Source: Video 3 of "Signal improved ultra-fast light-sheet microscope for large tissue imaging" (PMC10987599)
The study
The authors build an axially swept light-sheet microscope that scans two light-sheet foci in step with the camera's rolling shutters, and try it on cleared mouse tissues and on live zebrafish larvae in water.

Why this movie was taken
It is part of the live-imaging demonstration. Tg(6xNFKB:EGFP) larvae, 3 days post fertilization, make EGFP where the NF-κB reporter is active, a readout of inflammatory status. Larvae were kept in phenylthiourea to prevent melanin, anaesthetised with tricaine, the posterior tail was cut with a scalpel, and they were mounted in 1.5% agarose in an FEP tube. The tail injury site was imaged every 15 min over 16 h. This is a single panel at a different z depth from Supplementary Movie 2. Colours (dark blue to green-yellow) appear to be an intensity map of the EGFP signal; this is not stated. Red arrowheads were added by the authors to mark places of interest. A clock and x/y axes are printed; the length of the scale bar is not given. A title card comes first.

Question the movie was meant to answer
Where are EGFP-positive cells in the injured tail, and what, if anything, happens to their position, shape and brightness over time?

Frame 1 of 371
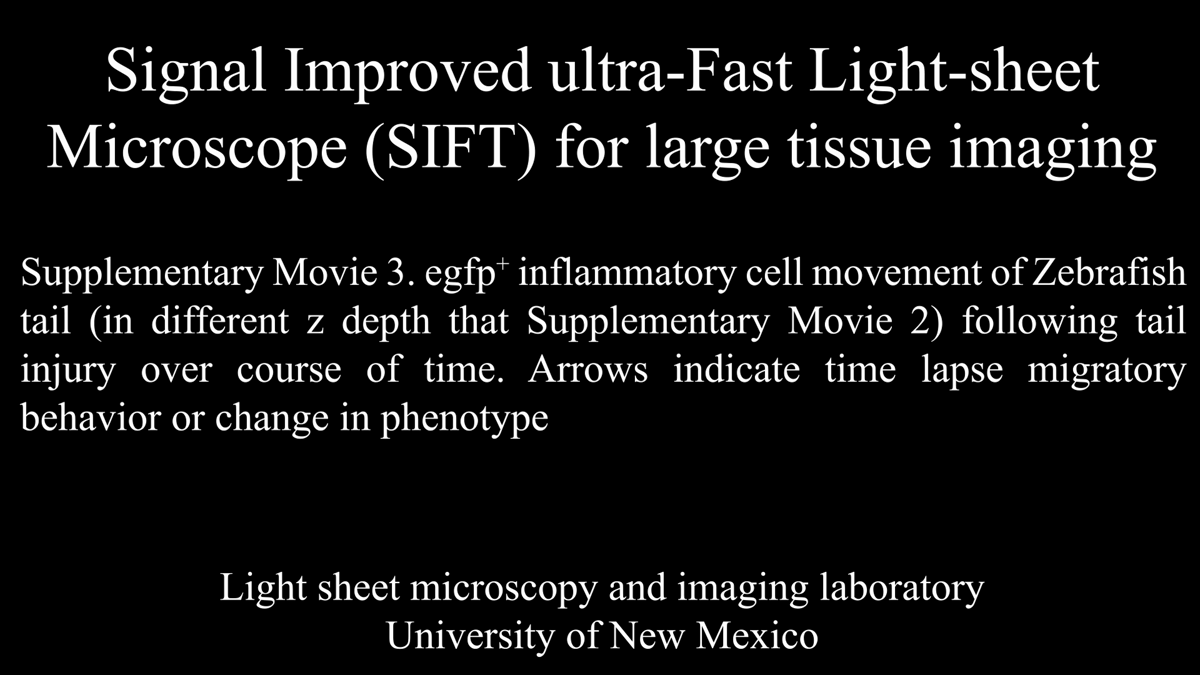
The system is the tail of a 3-day-old zebrafish larva, a thin fin fold of two epidermal layers around sparse mesenchyme, with notochord, muscle, neuromasts and blood vessels nearby, patrolled by neutrophils and macrophages. In other larval tail-wounding work, cutting releases damage signals such as ATP and sets up a hydrogen peroxide gradient; epithelium closes the wound, neutrophils arrive within the first hours, and macrophages follow and stay longer. NF-κB normally sits in the cytoplasm bound to IκB. Damage or cytokine signals activate IKK, IκB is degraded, and NF-κB enters the nucleus to switch on inflammatory and survival genes. Here six NF-κB sites drive EGFP, so a bright cell has had pathway activity, but the report lags by the time needed to make and mature EGFP and persists because EGFP is stable. The reporter does not identify cell type: epithelial cells, neuromasts and leukocytes could all be positive, so "inflammatory cell" is the authors' interpretation, to be tested against movement and shape.

The experiment asks whether positive cells migrate, change form or change brightness over 16 h. This frame is only the title card, which announces migration or phenotype change; it shows no tissue, so the starting inflammatory state is still unknown.

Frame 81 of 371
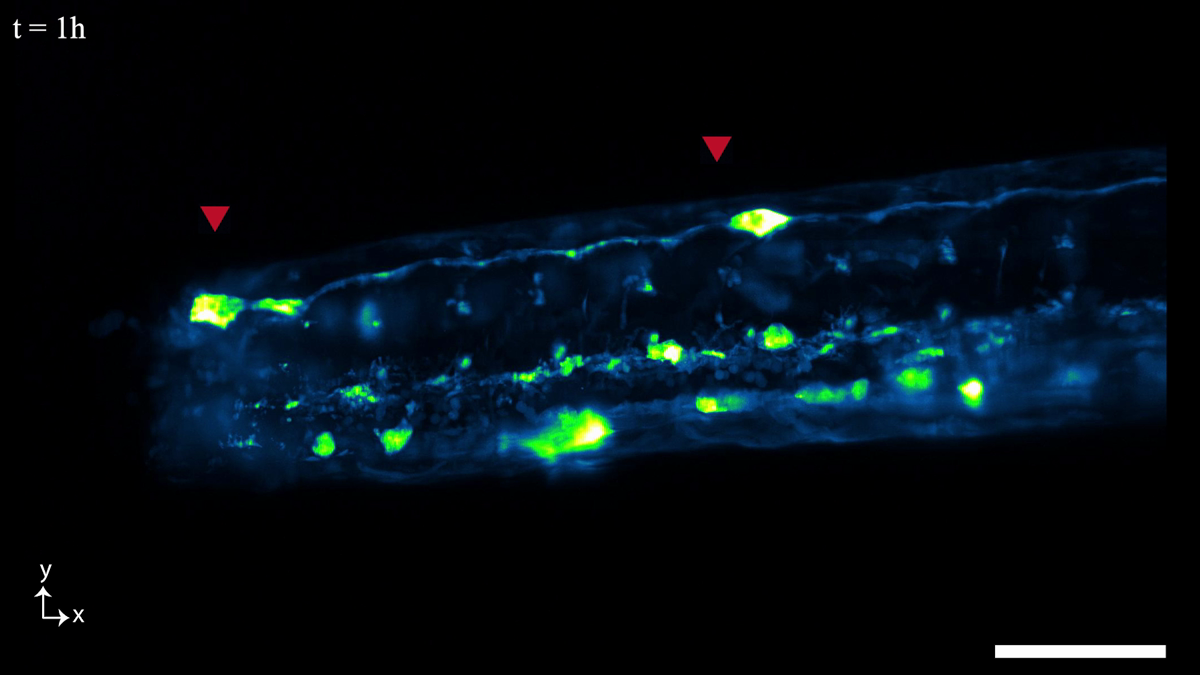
NF-κB reporter activity at the 1 h mark is already patchy. Strongly EGFP-positive bodies sit at the presumed cut end and well back along the tail, while most tissue is dim. EGFP needs time to be made and mature, so much of this signal probably predates the cut or is constitutive, and brightness alone does not mark a wound response.

The two bodies near the arrowheads, one at the stump and one spindle-shaped farther forward, lie on the same thin positive strand. Leukocytes could rest there, but neuromasts joined by interneuromast cells, or cells along a vessel, would look similar; this reporter is known to label neuromasts. Deeper in the tail, irregular positive cells with fine processes line a band containing dim round cells, perhaps caudal vessels and haematopoietic tissue, where macrophages or endothelium could be positive.

This is the first view of tissue, so it sets the baseline; migration and recruitment cannot yet be judged.

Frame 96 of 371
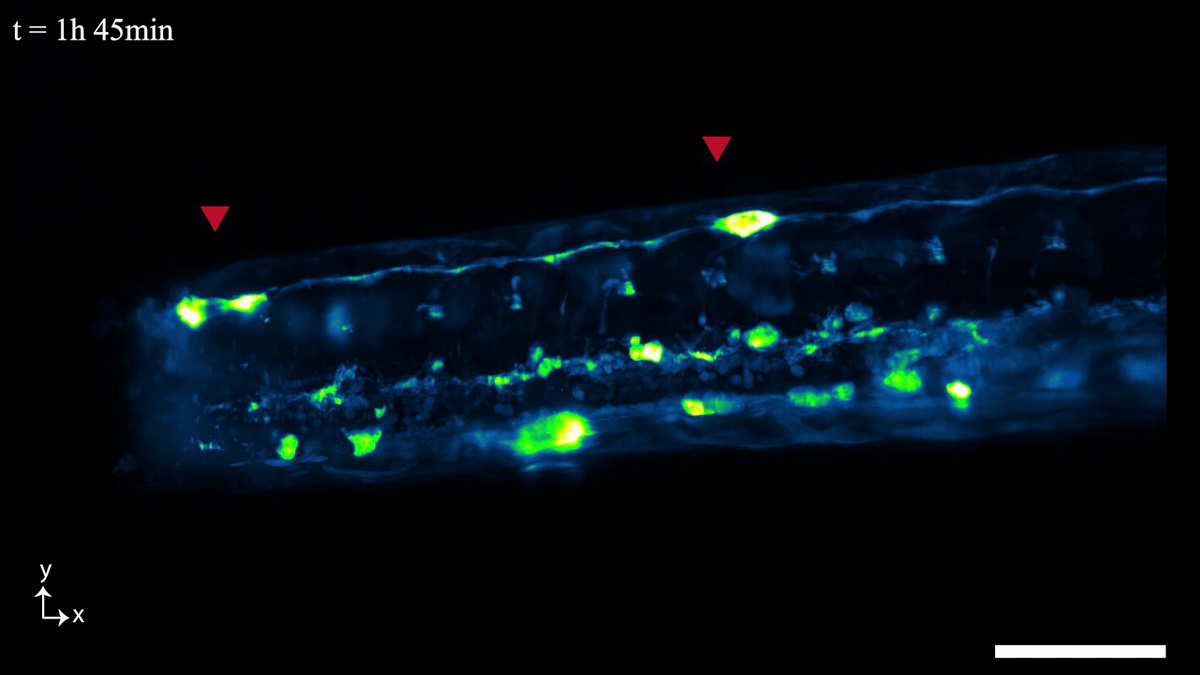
The stump is extending backward, and the positive cells are mostly carried with it. After 1h15, landmarks near the cut move backward about twice as far as those farther forward, and the strand's kink just ahead of the stump cells straightens. Rigid drift would move everything equally, so the tissue is probably lengthening, perhaps as contraction after the cut relaxes or the body axis uncurls; growth seems less likely this fast.

The spindle-shaped cell or cluster moves with the tissue around it and keeps its place on the strand, so it shows no migration, which favours a resident neuromast or strand-associated cell over a crawling leukocyte. At the stump the pair does remodel: the hindmost body contracts from a broad block to a compact wedge, while its neighbour thickens and brightens and they stay linked. Wound tension, cell rounding or active shape change could explain this; a focus shift could contribute. Brightening in 45 min may be redistribution of existing EGFP rather than new NF-κB activity. No recruitment to the cut is evident.

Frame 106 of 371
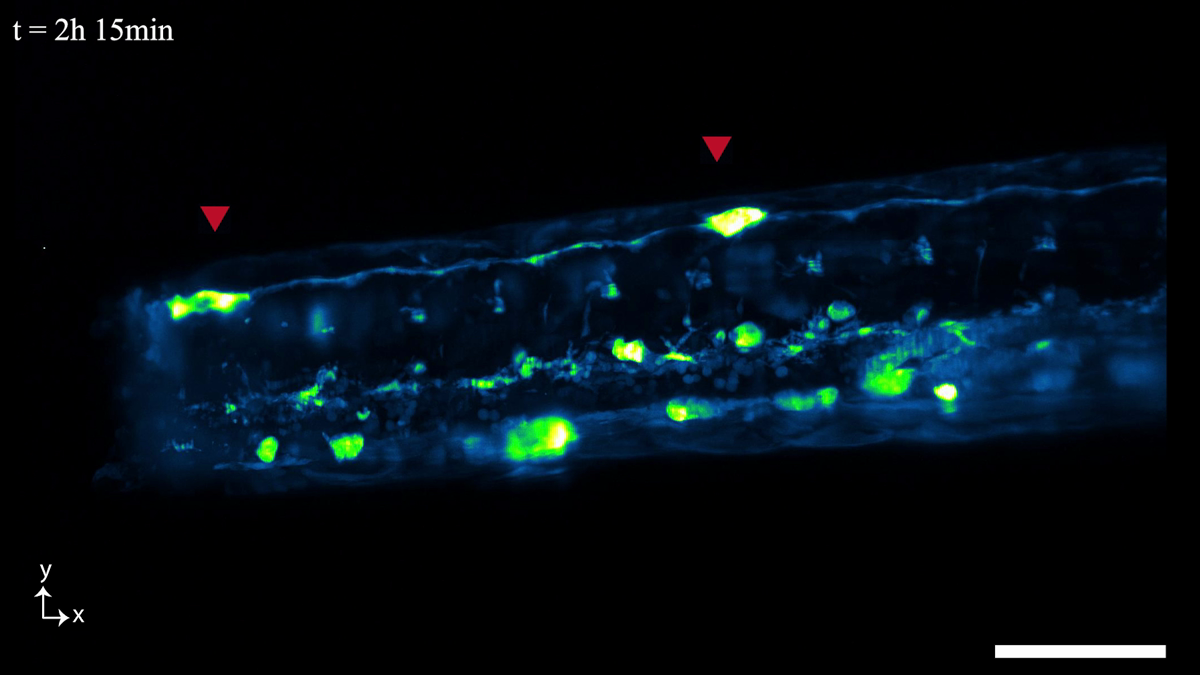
The stump's positive pair is drawing together while the rest of the tail keeps stretching backward, still more near the cut than farther forward. The forward member travels back roughly with its surroundings, but the hindmost body lags, so the gap closes and the two become one shorter, continuous body with its brightest part in the former partner. They are not jointly crawling toward the cut. Loss of tension on the strand beyond the cut, crowding against the wound margin, or active contraction could each pull them together; overlap in depth could exaggerate the apparent fusion.

The spindle-shaped body keeps its outline and place on the strand, strengthening the case for a resident structure. Positive cells in the ventral band also largely hold their order and spacing. At 2h15, then, the reporter shows local remodelling at the stump without clear recruitment. Leukocytes without reporter activity could be arriving unseen, and newly induced cells may not yet have enough mature EGFP to stand out.

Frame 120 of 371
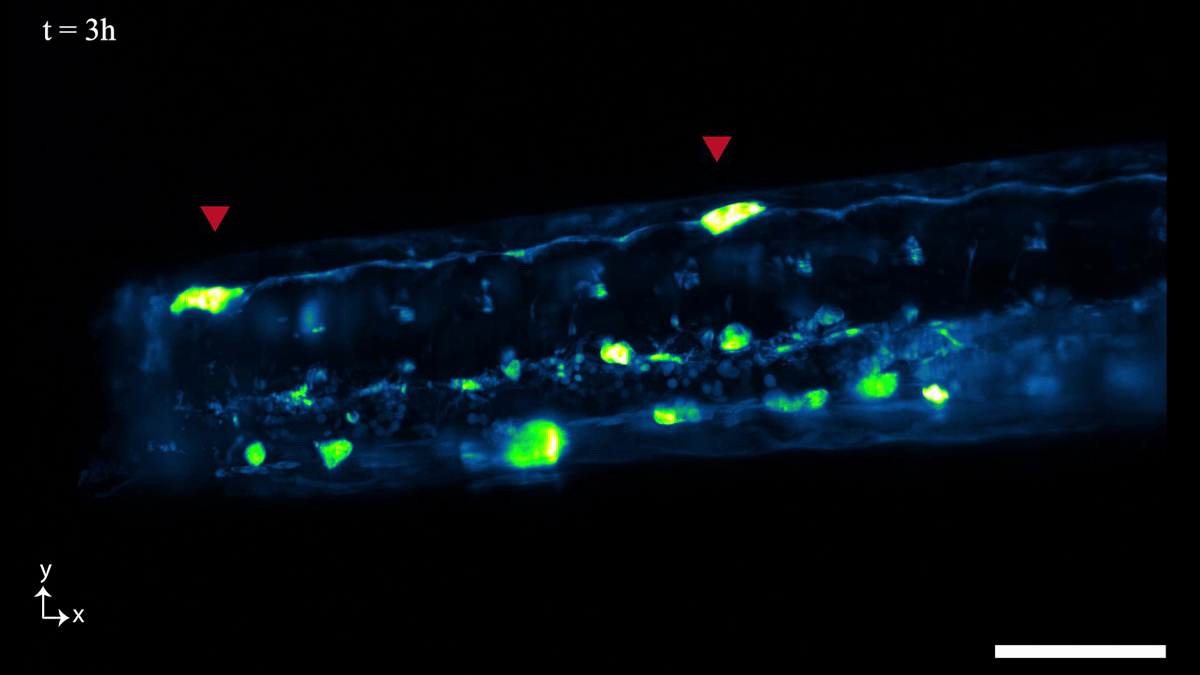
The stump's positive pair has consolidated further, while the two strand-associated bodies begin to slip against the tissue. Most of the tail shifts backward almost equally near the cut and farther forward, mainly by 2h45, so lengthening has eased and simple drift may now dominate. The merged stump body barely follows, leaving more space to the cut margin and losing the notch between its lobes. Contraction or released strand tension would explain this better than crawling to the wound.

The spindle-shaped body lags too: strand behind it lengthens and bows while the stretch ahead shortens. This qualifies my earlier statement that it keeps its place; local pulling or slow active movement is now possible, though the displacement is small and directed away from the cut.

A round cell above the ventral band dims steadily, and a large ventral patch becomes smaller. Because EGFP is stable, a change in depth is likelier than NF-κB shutting off. Recruitment is still not evident.

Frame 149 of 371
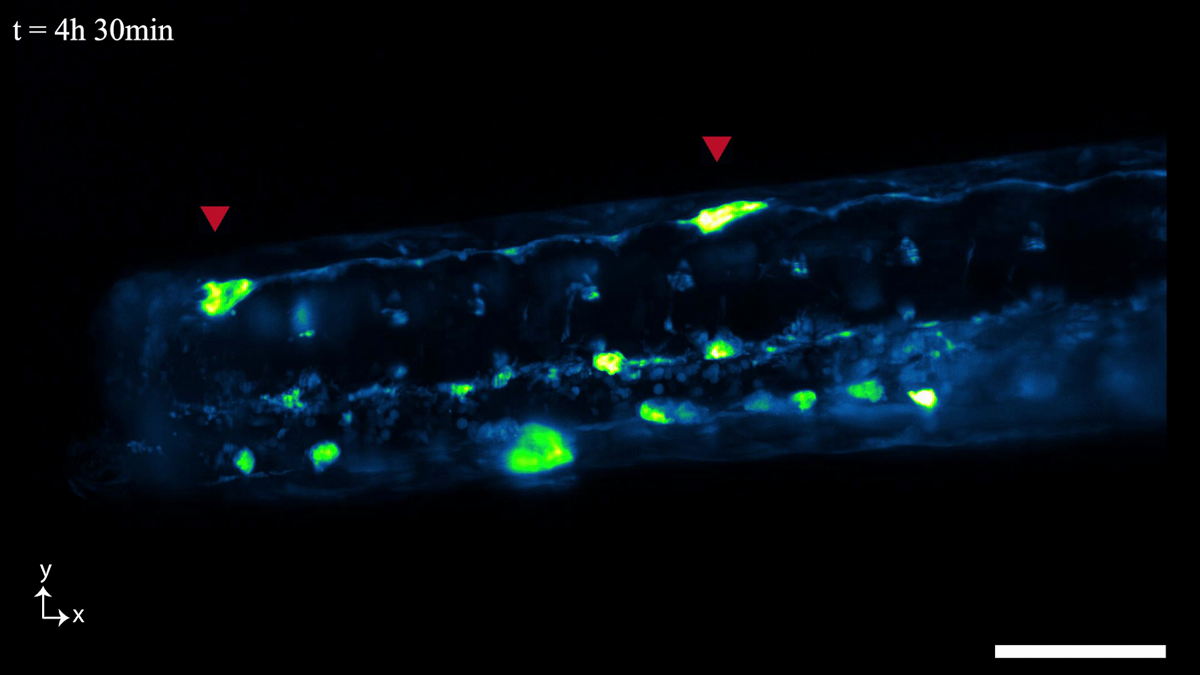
The stump body is now moving headward against its surroundings, away from the cut, while shortening. Its hind edge withdraws clearly and its front edge advances slightly, although the segmentally spaced dim cells beside it drift backward. The withdrawal is gradual, and the body ends compact, deeper from back to belly and irregular. Wound-released tension pulling it along the strand could do this; active retraction or reverse migration of a leukocyte is possible, but crawling toward the wound is not supported.

The spindle-shaped body instead elongates: its hind tip tapers and follows the tissue while its front stays nearly fixed, so stretching explains it better than migration.

Along the ventral fin, the large positive patch broadens and flattens as smaller neighbours slip backward, suggesting local deformation or a reshaping epidermal cell. The round cell above the ventral band keeps only a small bright lower part, again probably partly a depth change. At 4h30, no newly positive cells have gathered at the cut; reporter-negative leukocytes would be missed.

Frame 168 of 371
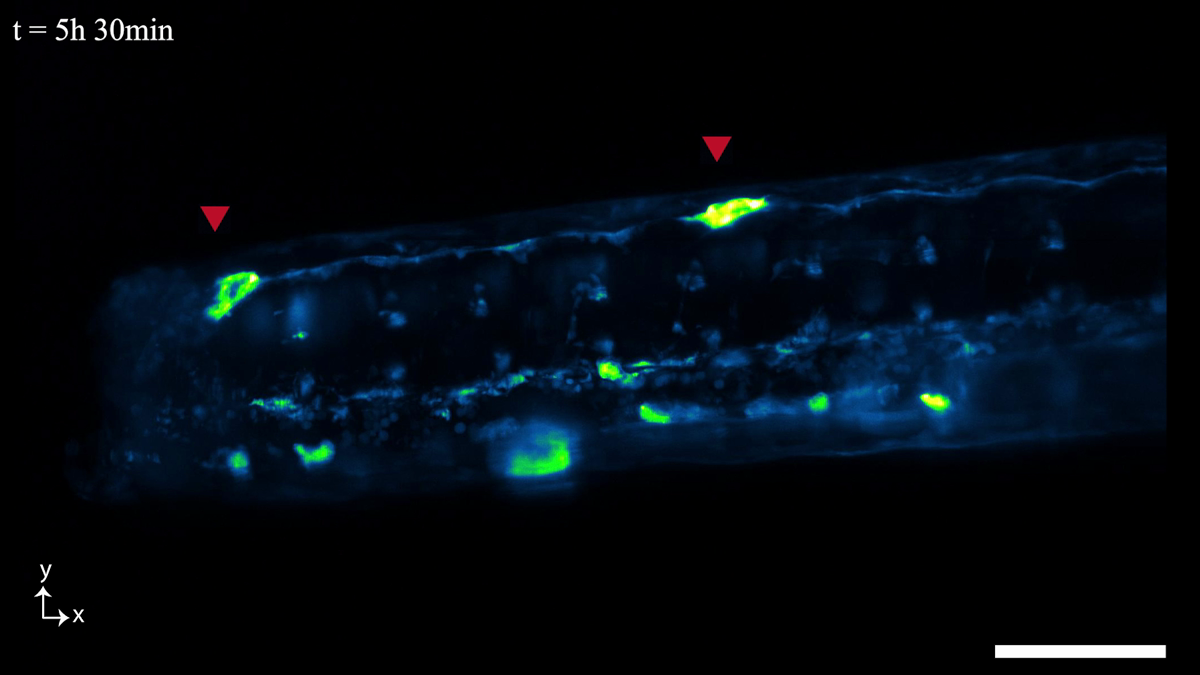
The tail is stretching again, now by its forward part moving headward while segmental cells near the cut barely shift, so the earlier backward drift has reversed there. The spindle-shaped body keeps its position as the strand kink ahead and the deeper cells move headward past it. Its earlier slip was in the opposite sense, so tissue layers sliding, or tethering, explains it better than directed migration.

The stump body keeps withdrawing headward and becomes a narrow, oblique ring with a dim centre. Support cells around less positive hair cells could look like this in a neuromast; so could a folded cell or a rotating cluster, so identity stays open.

In the ventral band, one positive cell fades gradually and a forward ventral patch dims unevenly before nearly disappearing. The large patch also loses its upper signal, which favours depth change over NF-κB shutdown. Near the cut, a small band-associated cluster flattens and extends tailward beyond its surroundings: possible crawling, but too slight to establish recruitment.

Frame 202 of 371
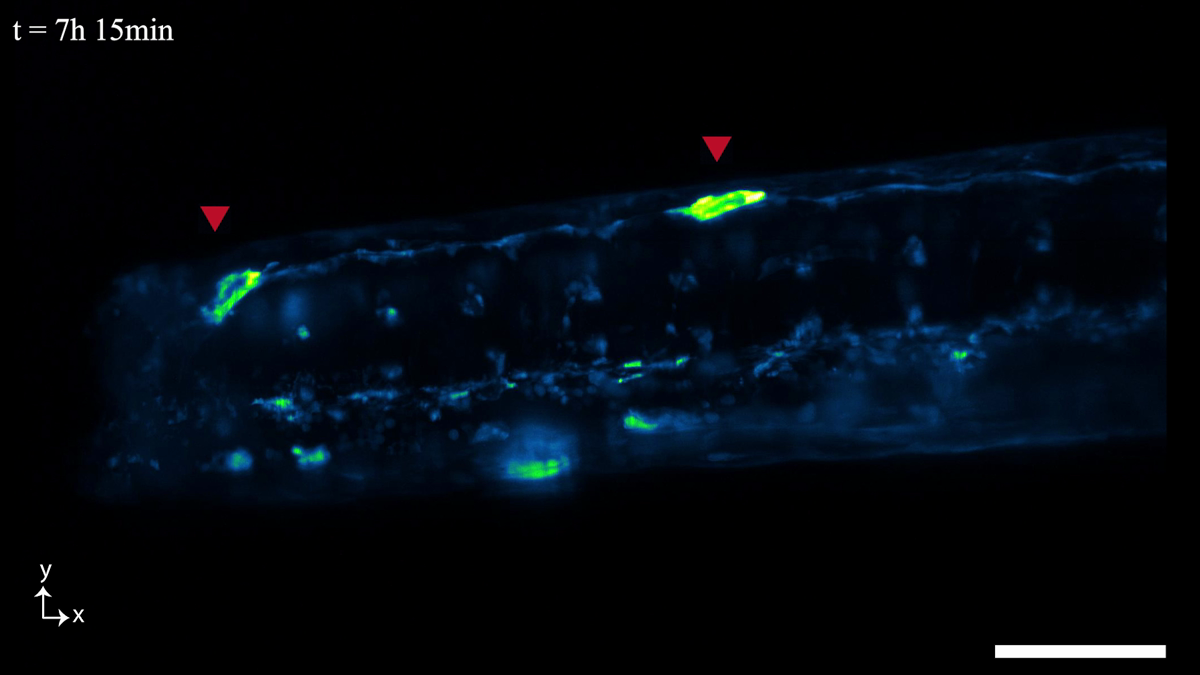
The tail is now shortening slightly, undoing part of the previous stretch. Segmental cells shift tailward, more in the forward tail than near the cut, where they barely move. That is relaxation or slow bending rather than growth. The spindle-shaped body's front end stays nearly fixed while its hind tip extends along the strand, so it lengthens without migrating. The stump body's headward withdrawal has paused. It narrows into an oblique, dim-centred form with both ends held, which fits a tethered structure better than a retreating leukocyte.

Several ventral positive cells disappear. One shrinks to a crescent and fades by 7h15, while a bright forward one and a round band cell drop out around 6h30, just as small band-associated spots appear or brighten nearby. The bright forward cell stays strongly positive in the companion movie of this larva at another depth, so it has left this depth rather than lost EGFP. The round band cell fades there too, so its loss could be real, by death or departure, or could reflect exit from both depths.

The small cluster near the cut gathers its signal at its headward end instead of extending further, weakening the case for crawling. Recruitment is still not evident.

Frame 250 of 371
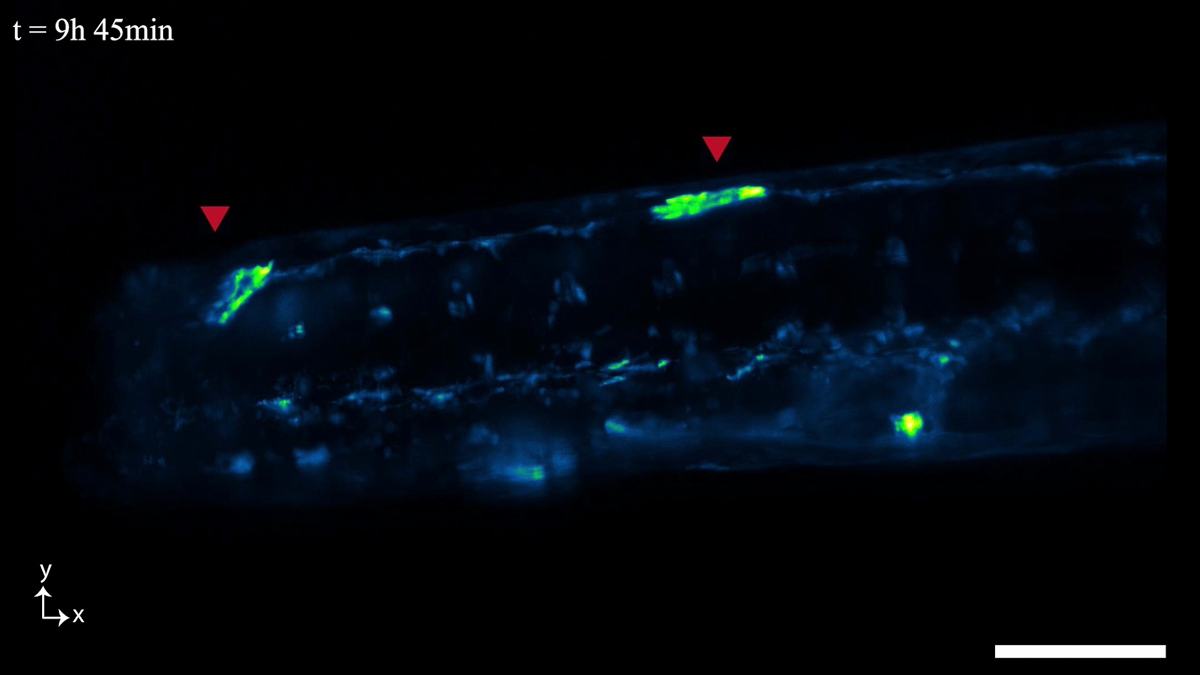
The tail keeps shortening gently: segmental cells shift tailward two to three times as far in the forward tail as near the cut. The spindle-shaped body again holds its front end while its hind end follows the tissue, so it lengthens. By 9h15 to 9h45 its single tapered tip has opened into several parallel strands, suggesting a cluster of elongated cells being drawn apart rather than one leukocyte, although protrusions from one cell could look similar. The stump body stretches too, its front tip advancing headward against the tissue while its hind end stays put. Tension along the strand would explain this without migration.

Far forward in the ventral fin, a faint positive spot at 8h becomes a strong, lobed cell by 9h45, drifting only slightly. Newly induced EGFP is unlikely: the companion movie at another depth shows a positive cell at this place throughout, so the cell that disappeared earlier is probably moving back into this depth. Ventral patches nearer the cut dim meanwhile, which also fits tissue tilting. No positive cells gather at the wound.

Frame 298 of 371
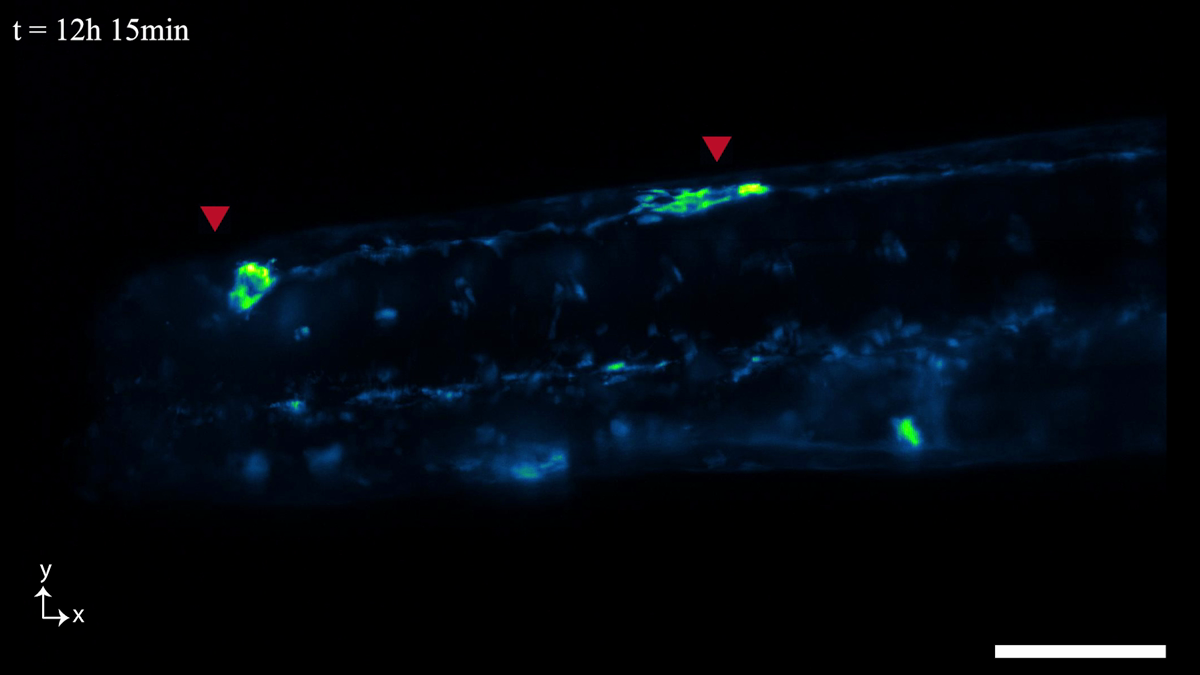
The stump body recoils, reversing its earlier stretch. It stays oblique until about 11h15, then its hind end draws headward while the front holds, leaving a rounded ring with a dim centre by 12h15. Nearby segmental cells barely move, so tissue shortening alone cannot explain this. Release of a hind attachment, active contraction or rotation could; a neuromast rosette remains plausible, but its identity is unproven.

The spindle-shaped body keeps its front end fixed while its hind part frays into a mesh that spreads tailward, and the stretch behind its bright front cap thins. This strengthens the case for several cells loosening or being drawn apart, though branching protrusions remain possible.

The forward ventral cell shrinks by 10h30, then elongates obliquely in place, with a dim extension beside it. That fits a stationary cell reshaping or tilting through the imaged depth better than NF-κB switching off and on, given stable EGFP. Positive cells still do not gather at the wound.

